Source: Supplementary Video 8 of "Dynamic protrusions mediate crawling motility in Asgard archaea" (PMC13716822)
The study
The authors set up oxygen-free live-cell microscopy of cultivated Asgard archaea, including Candidatus Lokiarchaeum ossiferum from an enrichment culture that also holds other microbes. They film cells attached to glass and measure cell shape and position over time.

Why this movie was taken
It shows the image segmentation used to compare cell body displacement with protrusion direction. Two live cells are shown, with no inhibitor mentioned, side by side under the authors' labels "Pulling" (left, 30 s per frame) and "Gliding" (right, 10 s per frame). Grey is the raw DIC image; overlays are computed, not fluorescent: blue, whole cell; red, cell body; green, protrusion tips; yellow arrow, cell body displacement, longer for larger displacement. Videos are stabilised on the cell body, so it stays in place while the grey image shifts inside the black panel. Each panel has its own clock, from 00:00 to 07:00 min (left) and 06:40 min (right) in the last usable frame. Scale bars 5 µm, different in each panel.

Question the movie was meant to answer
How, if at all, does the direction of cell body displacement relate to the direction and length of the protrusions?

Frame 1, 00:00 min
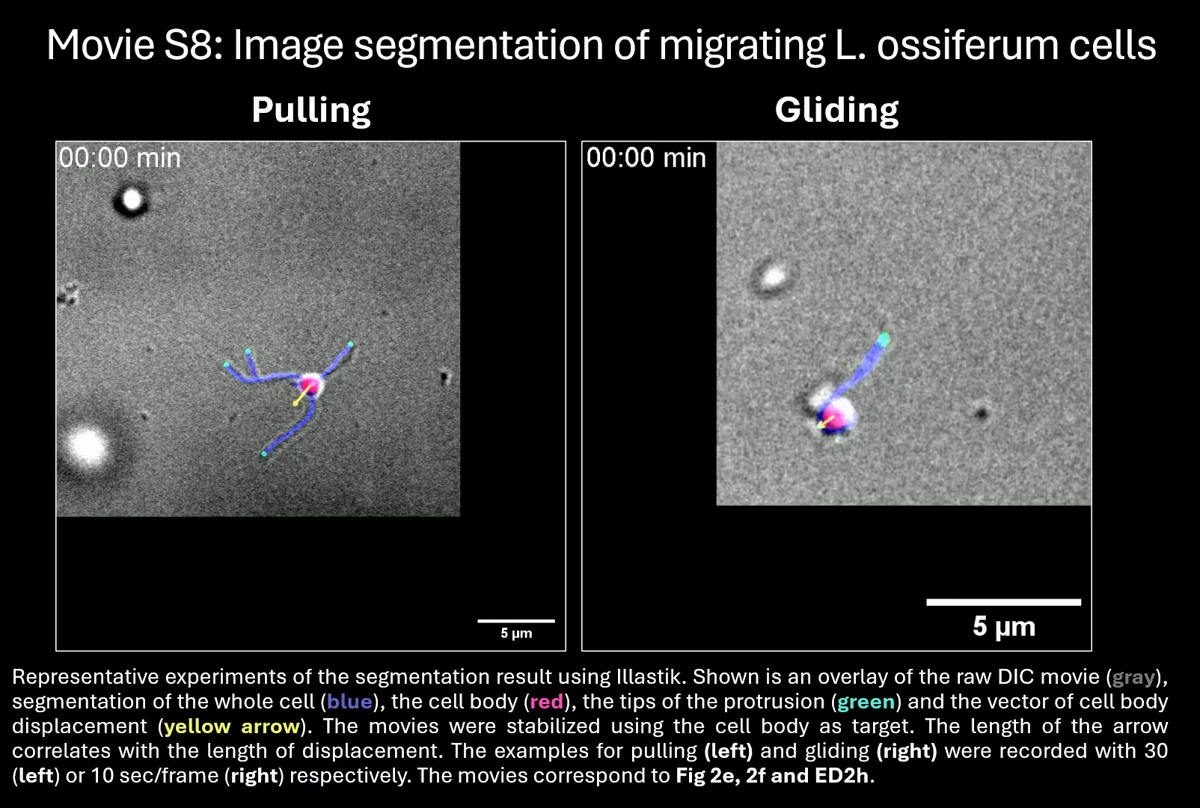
Candidatus Lokiarchaeum ossiferum, an Asgard archaeon, has a small rounded cell body that extends thin, often branched, membrane-bound protrusions. In other work, electron cryotomography found actin-like filaments in both the cell body and the protrusions, immunostaining identified them as Lokiactin, and the genome encodes gelsolin- and profilin-like actin regulators [PMC9834061]. Actin could therefore shape or move these arms, but nothing here labels it, and the force source is open. An attached arm that shortens or carries tension should draw the body toward its tip, with competing arms summing like a tug-of-war. Propulsion elsewhere on the surface, or passive drift, would not require the body to follow an arm. Comparing body displacement with protrusion direction and length tests these options.

At the start, the "Pulling" cell is multipolar, with three main arms about 4–6 µm long, one of them forked, giving four tips. Its displacement vector points almost at the tip of the long curved arm, slightly toward the fork and away from the shortest arm, as expected if the longer arms pull harder. The "Gliding" cell has one arm, traced for about 3 µm but faint and partly out of focus. Its short vector points almost directly away from that tip, so this step is not towing. A bright, unsegmented body touching this cell may be a neighbour or an attached vesicle. These are single-step vectors, so persistence remains to be seen.

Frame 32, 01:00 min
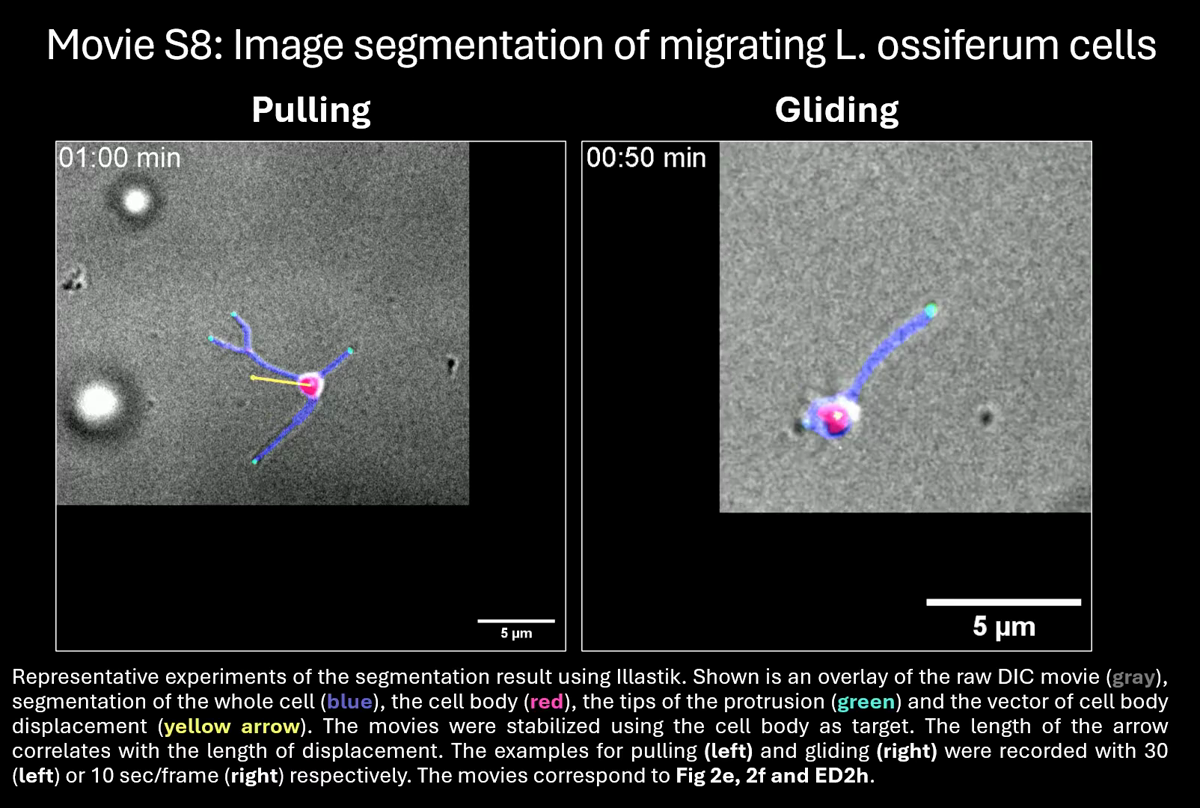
The "Pulling" cell is moving in steps toward its longer arms while those arms are still extending. The body shifted about 0.8 µm, mainly toward the long curved arm, then barely moved for the next 30 s. The vector is now at its longest and lies between the forked and long arms, closer to the forked one and away from the short arm. The forked arm grew from roughly 5.5 to 7 µm and swung around, and the long arm straightened. Straightening suggests tension, but no leading arm has clearly shortened, so contraction toward fixed tips is not shown.

The "Gliding" cell's arm reads about 4.4–4.8 µm instead of 3, nearly all of the change within the first 10 s. The body moved away by only about 0.3 µm then, so stretching by the body cannot explain this. The authors' longer film of this cell shows an arm of about 4 to 4.5 µm in the preceding 30 s, so the arm probably settled into focus and little of the change is growth. The body has since nearly stalled, with an intact arm that is not towing it. One to three small blobs stay beside the body and change position every 10 s, sometimes being traced as short arms. They could be attached vesicles or small neighbours; surface-bound vesicles and blebbed protrusions are known in this species [PMC9834061]. The bright body seen at first may be one of them.

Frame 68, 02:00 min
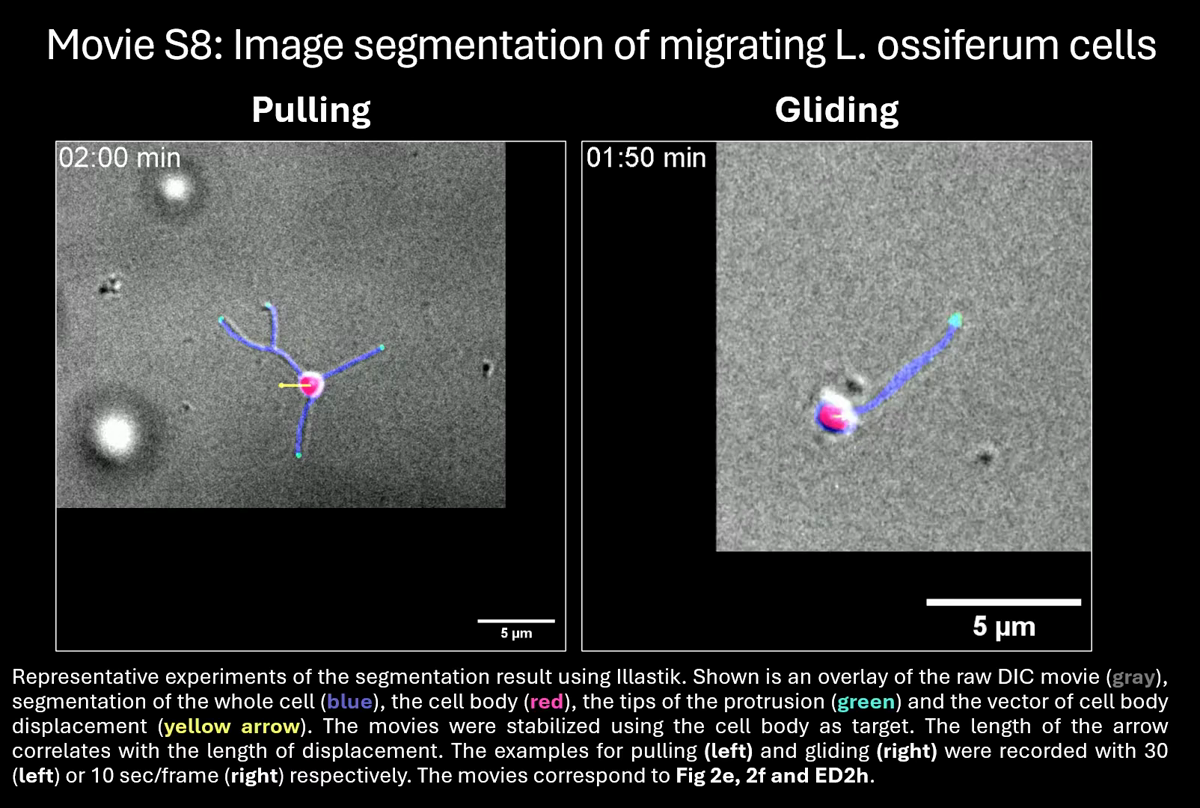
The "Pulling" cell now shows what towing predicts: its body advances about 2.4 µm between the forked and lower arms, while the lower arm shortens from about 6 to 4.5 µm with its tip nearly fixed relative to stationary debris. The forked arm's stem also shortens, yet one branch tip advances about 2 µm, so growth at the tip and shortening near the body may coexist. The opposite arm lengthens from about 3.5 to 5 µm around an almost stationary tip, probably stretched or paid out. Most travel occurs in the first 30 s. This step matches the direction of the long arrow already drawn at 01:00 and half its length, so arrows mark the upcoming step at about twice its true size, which reconciles the earlier stall with that long vector.

The "Gliding" cell barely moves, then jumps about 1.2 µm within 10 s, roughly 45–50° off its arm. The arm keeps its length near 5 µm and its tip shifts by about 0.7 µm too, so body and arm move together and shortening toward an anchored tip does not explain the step. Surface propulsion, or sudden release of a hold at the rear, remains possible. The small satellites beside the body change sides during the jump, but they did so in earlier steps without moving it.

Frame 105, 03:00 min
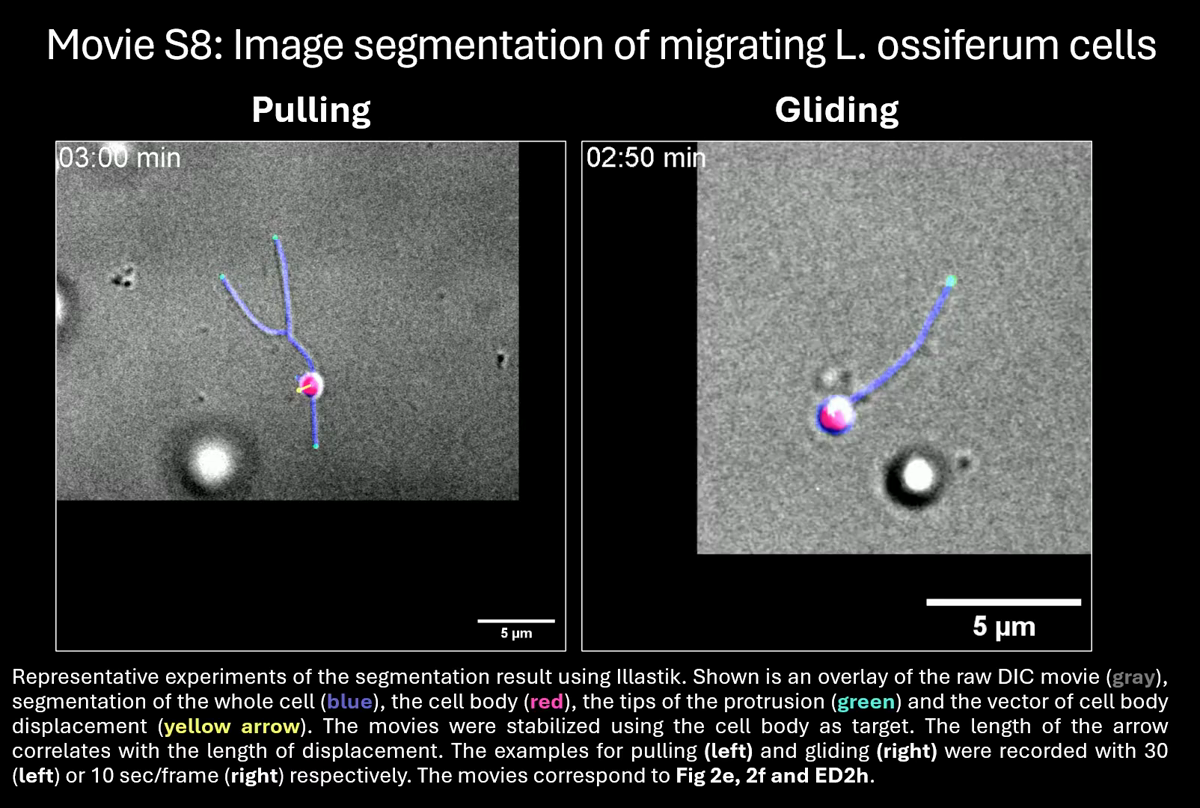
The "Pulling" cell goes from a three-way to a two-way tug-of-war. The arm opposite the fork disappears within 30 s, through retraction, detachment or loss from focus, and the body shifts about 1 µm nearly opposite it. Releasing its tension would leave the fork and lower arm to pull the body this way. Next, the body edges about 0.5 µm down the lower arm, which shortens by 0.5–0.8 µm toward a tip fixed relative to debris. This is the cleanest match to towing so far. Meanwhile both fork branches lengthen, one from about 3 to over 6 µm, beyond a nearly stationary branch point. The body moves away from this growing fork, so length alone does not predict pull. Floating objects nearby move in opposing directions, arguing against uniform flow.

The "Gliding" cell is mainly extending its arm, which reaches about 6 µm, its longest so far. The tip advances about 1.6 µm relative to debris while the body follows by only about 0.7 µm toward the arm's side, in small jittering steps. Growth outruns the body, so towing is not shown in this minute. The satellites still change sides and are sometimes segmented as tips; their contact does not reliably displace the body.

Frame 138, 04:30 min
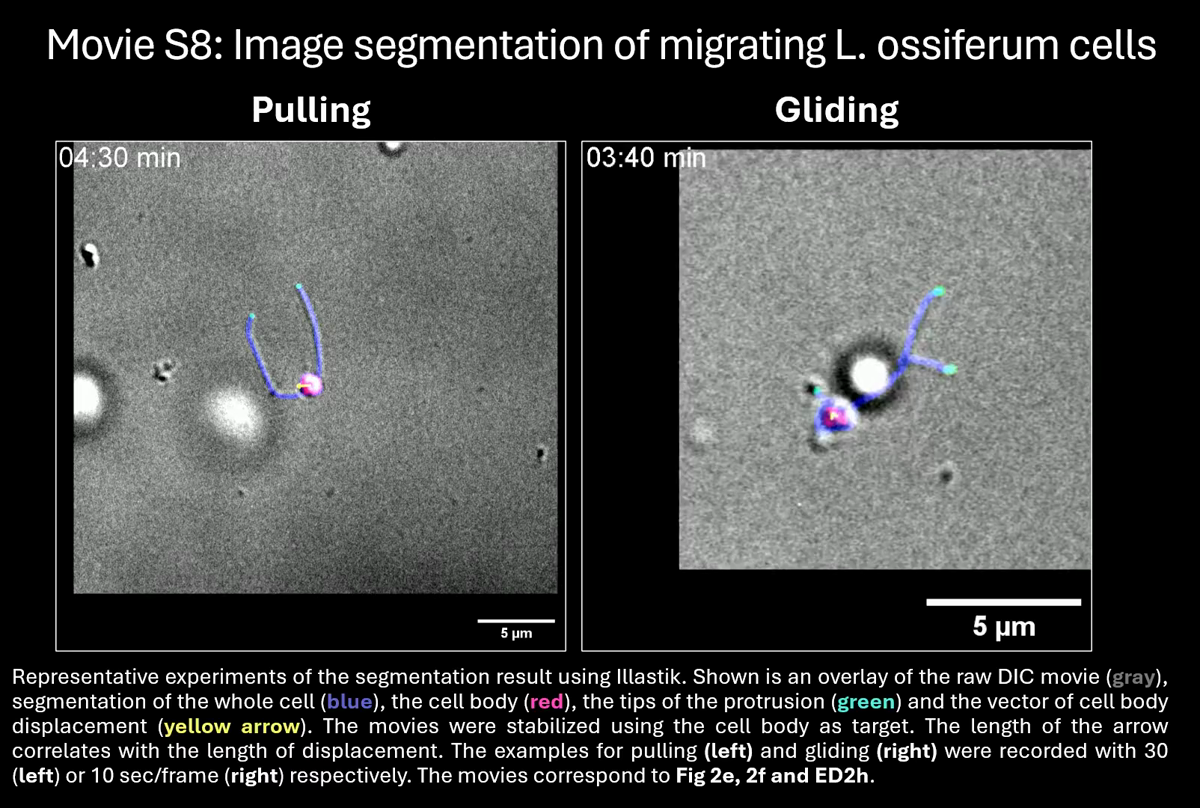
The "Pulling" cell now reels itself in toward its fork. Between 03:00 and 03:30 the branch point moves outward by about 2.5 µm, giving a stem about 6 µm long. The branch point then holds still relative to debris while the body advances about 2.7 µm and the stem shortens to match. In the next 30 s the body travels another 4 µm and reaches the branch point, so both branches now emerge from it separately. The branch tips keep advancing, so the cell takes up its stem near the body while extending beyond it, with an attachment near the fork probably holding the load. The opposite arm's tip is dragged along, then disappears; its released grip may explain the acceleration. Actin turnover or membrane tension could supply the force.

The "Gliding" cell's arm gains a side branch of fluctuating length. Its body creeps about 0.8 µm toward the arm while the main tip stays nearly fixed and the arm shortens by roughly 0.5 µm. Weak towing is therefore possible here, although a drifting sphere passes close by.

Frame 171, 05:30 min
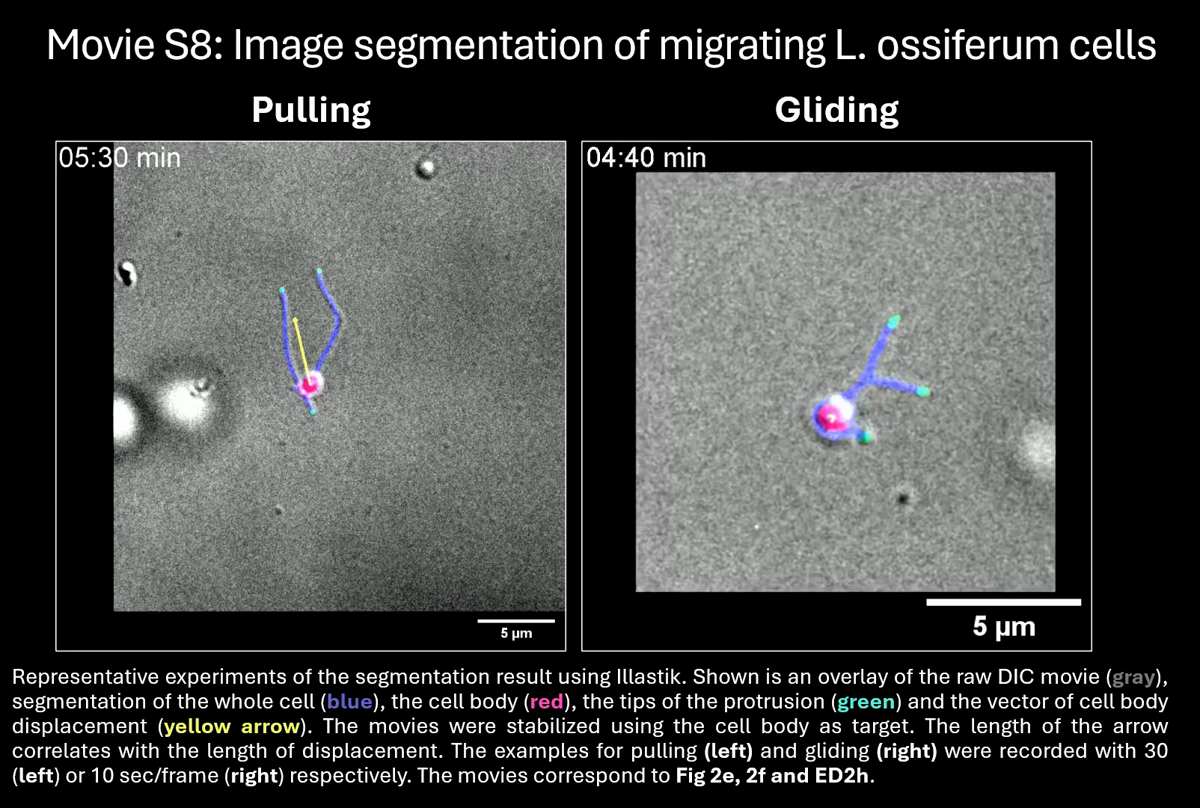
The "Pulling" cell alternates tip extension with hauling of its body. In the first 30 s the body shifts only about 0.3 µm while both branch tips advance about 1.5 µm. It then jumps about 2.5 µm, in a direction between the bases of the two arms, taking up the segment of the left-hand arm that led to its bend. A short tail now lies at that bend's former site, probably a residual attachment the body has passed. The other arm has kinked at a point along its former shaft, some 2–2.5 µm behind where its tip had been, as expected if that point stayed anchored while the body swung sideways. Its tip meanwhile advanced a further 1.3 µm. Tips keep growing, so the arms need not shorten overall to pull.

The "Gliding" cell now looks more like towing than its earlier behaviour. Its body travels about 1.5 µm toward the arm while the branch point and main tip stay nearly fixed relative to debris, and the stem shortens from about 2.9 to 1.7 µm. However, the fastest step, about 0.8 µm, points some 65° off the main tip and coincides with the touching sphere's departure, so passive drag may contribute. Smaller steps after the sphere has gone still run along the arm.

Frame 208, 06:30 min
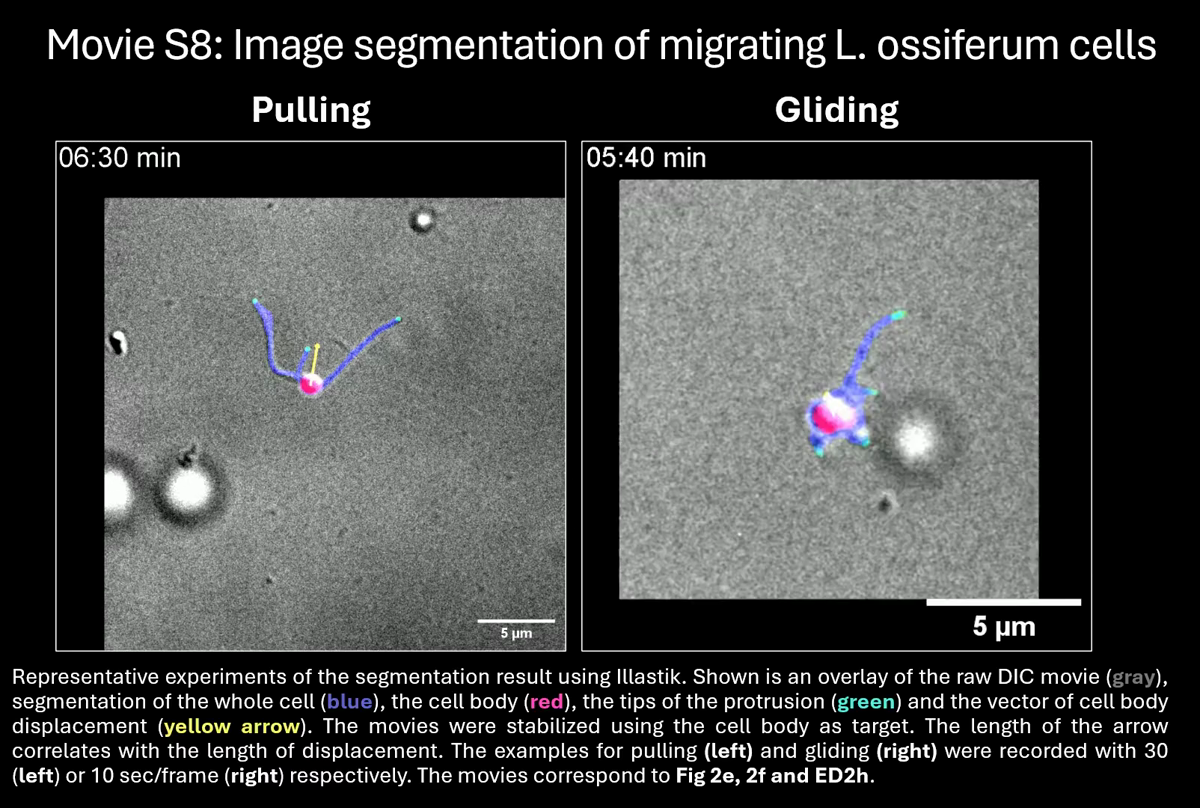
The "Pulling" cell keeps hauling its body between two growing arms, taking about 2.2 and then 2.5 µm in successive 30 s steps. The second step turns toward the right-hand arm, whose outer half first swung widely while its kink stayed nearly fixed relative to debris. The body then draws level with that kink, so attachment along the shaft probably bears the load, supporting the earlier anchoring idea. An untraced side branch about 1.4 µm long now juts from this arm where its outer bend had been, perhaps another residual attachment. As the body moves sideways, the other arm bends around a similarly stationary point, although its tip advances about 2 µm per step. The tail is dragged along and disappears, while a faint 2 µm projection is traced between the arms; it could be new or the tail swung forward.

The "Gliding" cell mostly jitters while its main tip grows out about 0.5 µm. The body then moves about 0.7 µm within 10 s toward its side branch, roughly 60° off the main arm. Both tips and the branch point hold nearly still during this step and the main arm shortens by about 0.3 µm, so pull by the two branches together would fit. A sphere later crosses the arm without carrying it away, which argues that the arm is attached.

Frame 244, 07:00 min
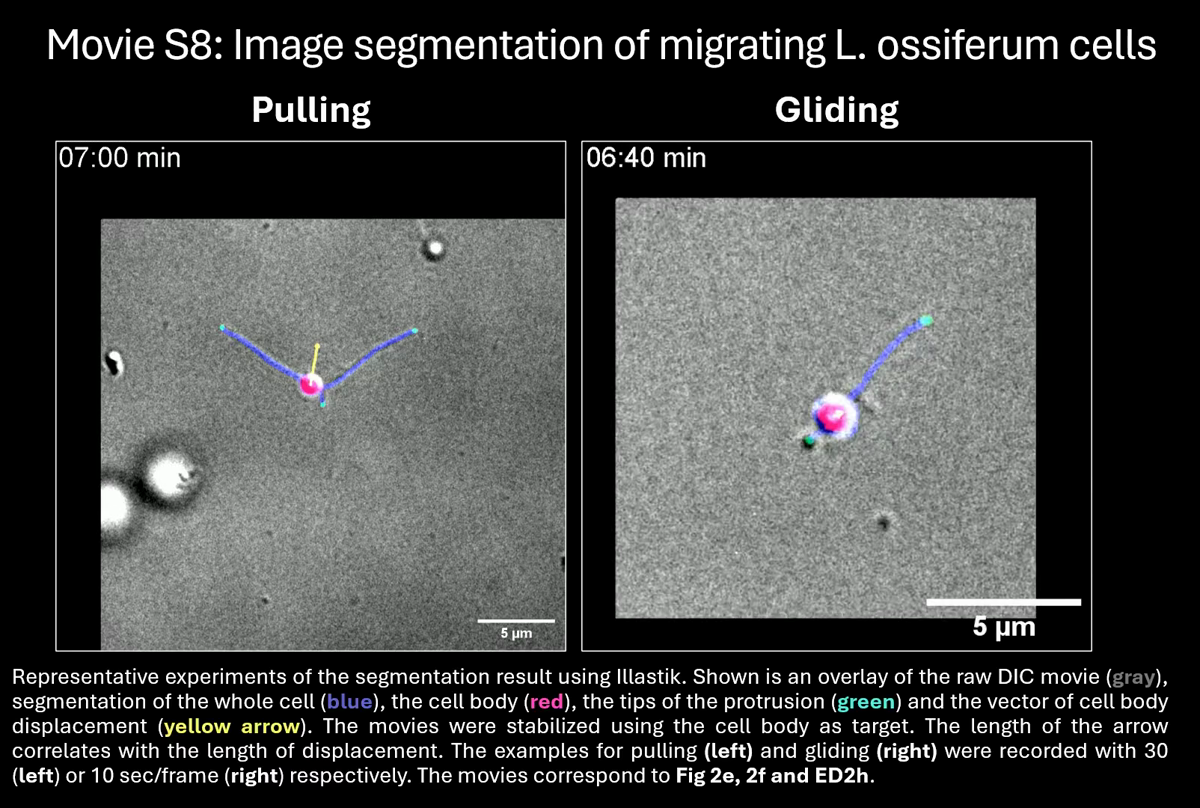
The "Pulling" cell ends as a two-way tug-of-war, its body advancing about 1.4 µm between two long arms, in the direction their combined tension would favour. The left-hand arm straightens and shortens from about 7.3 to 6.2 µm although its tip advances roughly 2 µm. Its bend leaves its former site, so that anchor probably released under tension. The other arm lengthens, so pulling again does not require every leading arm to shorten. The short middle projection disappears as the body approaches its former tip. The body also trails a stub at the place where the right-hand arm had kinked at 05:30, within about 0.4 µm, so that point has probably stayed attached for 90 s while the body passed it. The displacement matches the preceding arrow's direction, supporting the upcoming-step reading.

The "Gliding" cell shifts about 0.7 µm toward its arm's side, mostly while a sphere passes over it, then nearly stalls. The branch point stays put relative to debris, so the body has now closed up to it; the side branch emerges at the body's edge and is no longer traced after 06:10, though a faint stub remains. Beyond it the main tip advances about 1 µm and the arm lengthens slightly. Overall, the "Pulling" body repeatedly follows its arms. The "Gliding" body does so only loosely in single 10 s steps, but its summed travel runs along the arm; neither force source is identified.

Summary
*Ca.* Lokiarchaeum ossiferum attaches thin arms to the glass, and its body can move as the balance of tension among them changes. The "Pulling" cell begins with three arms and moves between its forked and lower arms by 02:00. The opposing arm disappears by 03:00. By 04:30 the body has taken up the fork's stem and reached the branch point, leaving both branches attached directly to it. From 05:30 to 07:00 it advances between these growing arms in uneven steps. Measured against stationary debris, its net travel is about 14 µm, or 2 µm/min by this clock; the authors show the same frames elsewhere at 60 s each, so the rate could be half that.

The "Gliding" cell takes small steps, typically 0.2 µm per 10 s. Its arm extends to about 6 µm by 02:50, gains a side branch, shortens to about 3.5–4 µm by 04:40 and appears unbranched at 06:40. The body shifts about 5 µm toward the arm's side, at about 0.7 µm/min, and the tip advances about 6 µm. Actin could power either behaviour, but the force source is not shown.

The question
Direction is largely answered for these two cells. Each "Pulling" step longer than 1.2 µm runs within 40° of the summed arm vectors, most within 20°. Steps below 1 µm do not (44–161° off), and some follow one arm, as around 03:00. Length is a weaker guide: large steps run between the arms more than at the longest one, weighting arms by length fits no clearly better than counting them equally, and leading arms can grow during hauling.

The "Gliding" cell's link depends on time scale. Single 10 s steps lie a median of 53° from the arm, and the first points away from it. Over 30 s this falls to about 35°, over 1 min to about 15°, and the net path lies within 10° of the starting arm. Successive steps of one cell per class are not independent samples, and alignment does not prove force.

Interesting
1. The "Pulling" cell extends its tips while its body consumes the arm bases, with branch points and bends staying still (03:30–06:30). The right-hand arm's kink at 05:30 and the stub behind the body at 07:00 coincide within 0.4 µm. Adhesions along the shaft probably bear load; I am moderately confident. Interference reflection imaging or traction measurements, adapted to oxygen-free conditions, could locate them, and laser cutting beyond a bend would test whether the outer arm is needed.

2. Loss of opposing arms accompanies body shifts around 03:00 and faster travel by 04:30. The arm lost at 02:30 is missing from the unsegmented images too, so it is not a tracing failure. Release of a rear grip could set the pace, but loss from focus and cause versus consequence remain unresolved, so confidence is low to moderate. Cutting rear arms and measuring the immediate recoil would test this.

3. The "Gliding" cell may be a slower extend-and-haul crawler: its arm grows first, then the branch point stays within about 0.5 µm from 03:40 to 06:10 while the body closes from about 3.2 to 1.2 µm of it, much as the "Pulling" cell did. Its largest steps, including the 1.2 µm jump at 01:40, run 50–65° off the arm, and some coincide with passing spheres, so propulsion or drag could also contribute; confidence is low to moderate. Comparing displacement over 10 s to several minutes in many cells, with and without actin inhibitors shown to act on Lokiactin, could separate these.

